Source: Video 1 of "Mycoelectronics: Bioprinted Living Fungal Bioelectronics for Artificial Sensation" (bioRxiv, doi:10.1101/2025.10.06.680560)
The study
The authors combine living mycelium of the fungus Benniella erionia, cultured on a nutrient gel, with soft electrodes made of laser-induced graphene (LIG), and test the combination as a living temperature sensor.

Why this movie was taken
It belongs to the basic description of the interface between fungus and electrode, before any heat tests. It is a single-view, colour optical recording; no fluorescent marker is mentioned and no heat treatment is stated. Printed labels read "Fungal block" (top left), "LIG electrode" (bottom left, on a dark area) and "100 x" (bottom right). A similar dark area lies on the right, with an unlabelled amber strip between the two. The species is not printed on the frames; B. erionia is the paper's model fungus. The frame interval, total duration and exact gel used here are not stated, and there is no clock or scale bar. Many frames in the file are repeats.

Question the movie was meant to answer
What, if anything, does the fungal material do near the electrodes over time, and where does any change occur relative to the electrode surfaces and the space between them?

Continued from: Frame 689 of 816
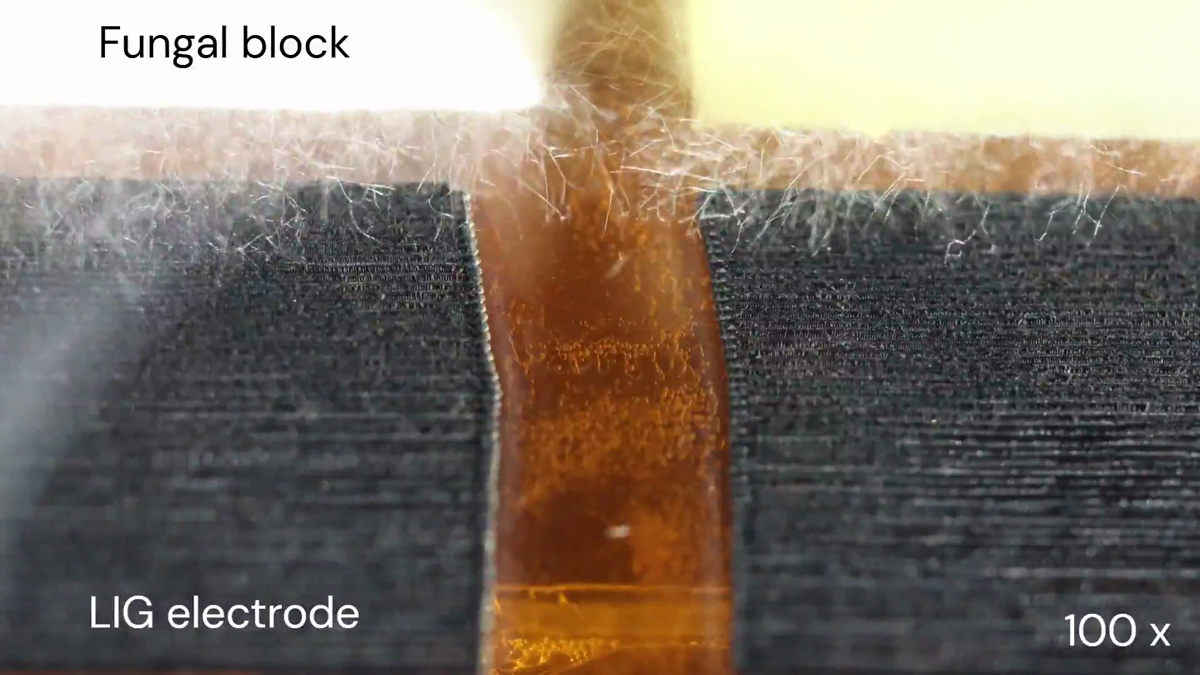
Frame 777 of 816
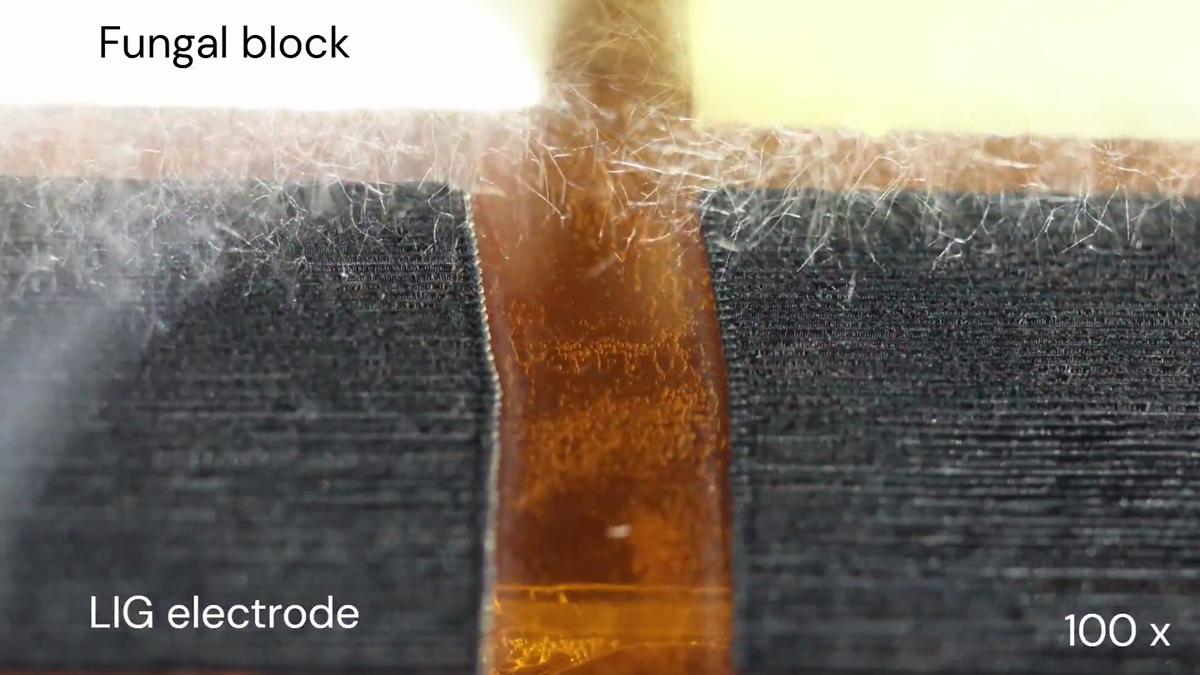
The mycelium keeps advancing across both electrodes at much the same pace as before, filling in as it goes. On the labelled one, the older patch moves steadily inward to about twice the gap's width, and a fine filament lengthens ahead of it late in the interval. Other branches extend beside it, toward the strip. Such leading tips, with branches filling in behind, suit a colony still fed from the gel. The patch now overlaps the stationary haze, so its true density there is hard to judge.

On the second electrode, the hyphae form a deeper, more forked fringe. A pale tip appears well ahead of it, nearer the strip, and moves inward. A faint line leads back from it to the fringe, so it is probably a hypha partly out of focus. The earlier hook is now part of a longer branched cluster, so it didn't mark a lasting turn away from the interior.

Between the blocks, the tangle's lowest tips descend to about the level of the faint mark, which has itself lengthened, making a hyphal origin more likely. The farther strip is still bare, and fusion and electrical contact remain unproven.

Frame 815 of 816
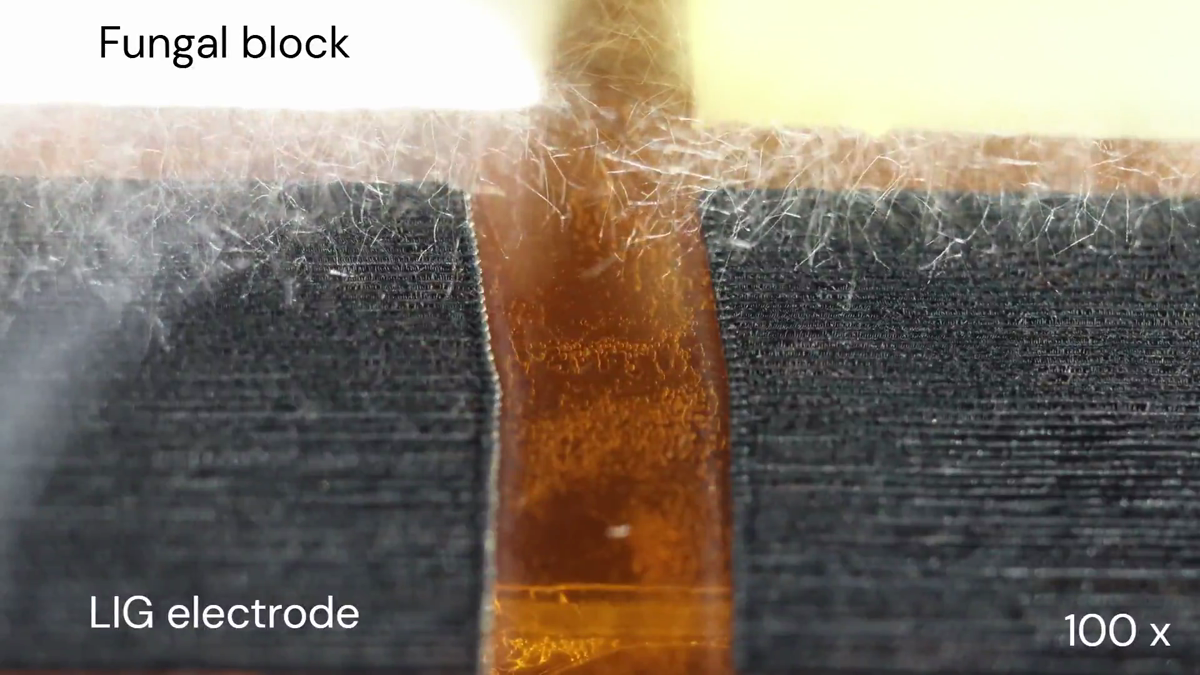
The mycelium ends the movie still spreading over the near ends of both electrodes. The gain in depth is small mainly because the interval is short; the pace is only slightly lower. On the labelled electrode, arms beside the older patch fill in, a short branch toward the strip lengthens, and near the electrode's inner side a thin hypha becomes traceable well beyond its earlier end. The filament ahead of the patch extends a little further, then its end fades, probably through loss of detail rather than retraction. A bright rod also develops from a faint point beyond the fringe and persists. It could be part of a hypha catching light, but its connection is unresolved.

On the second electrode, the leading tip moves a little further inward, and several forked arms behind it lengthen. Between the blocks the hyphae remain tangled, with a few tips near the second electrode slightly lower, and the farther strip stays bare.

Overall, the fungus left its blocks, crossed the gaps and advanced over both electrodes from their near edges. Gel reserves probably fed this exploration, while adhesion, fusion and electrical contact remain unproven. Nothing here shows that growth has stopped.

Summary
The system is living mycelium, presumably *Benniella erionia*, in two gel blocks facing two graphene electrodes. The title card calls it aerial mycelium. Hyphae extend at their tips, probably driven by turgor and delivery of wall material. Branching multiplies those tips, and the gel behind probably feeds them across surfaces that offer little food.

A single short projection hung from the labelled block at 121 and had forked by 177. A scattered fringe followed by 239, and the second block had begun by about 279. Single hyphae passed the labelled electrode's edge at about 390, and the second's by about 470 to 480. Both fronts then widened, deepened and branched, while hyphae from the facing block corners tangled between them. By 815 a sparse, uneven network lay over the near ends of both electrodes, averaging about twice the gap's width beyond the labelled edge and a little over once beyond the other. The ruled graphene stayed visible, so no closed mat formed.

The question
The fungus grows out of both blocks, crosses the gaps and spreads over the near ends of both electrodes. Frames 239, 399, 479, 539 and 815 show this sequence. Hyphae also fill the space between the blocks and reach about a gap's width down the near end of the amber strip, but its farther part stays bare. The labelled block's front moves about half a gap's width per 100 frames both before and after it meets graphene. Growth therefore looks like general outward spread, with no clear attraction to graphene and no slowing on it.

The movie answers where growth occurs clearly, but the whole question only partly. "100 x" is probably the playback speed, since sister movies carry such labels beside ordinary camera views and scale bars, but without a stated frame rate or scale bar it gives no absolute rate. One view can't show whether hyphae adhere to graphene or pass above it. It doesn't test electrical coupling.

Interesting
1. Hyphae from the two blocks intermingle between the facing corners (479 to 815) without a visible avoidance zone. Another movie of this paper shows aerial hyphae spreading into the air gap between two separate blocks. If they fuse, the blocks could become one cytoplasmic network. Intermingling is fairly certain and fusion unknown. Confocal imaging and dye or photobleaching across contacts would test it.

2. Hyphae spread over the graphene at a wide range of angles, more often across its ruled lines than along them (599, 815). The grooves may guide them weakly, or the hyphae may be aerial. I am moderately sure of the direction, but not the cause. Rotating the ruling, using smooth controls and imaging height would separate these.

3. The second block lags the first by roughly 80 to 110 frames at every stage on the electrodes, yet its front then advances at a similar pace. That points to a later start more than to poorer growth, perhaps from less or younger mycelium near its edge, or different moisture. The lag is clear, but its cause is a guess. Matched inocula, swapped block positions, controlled humidity and biomass staining would test it.

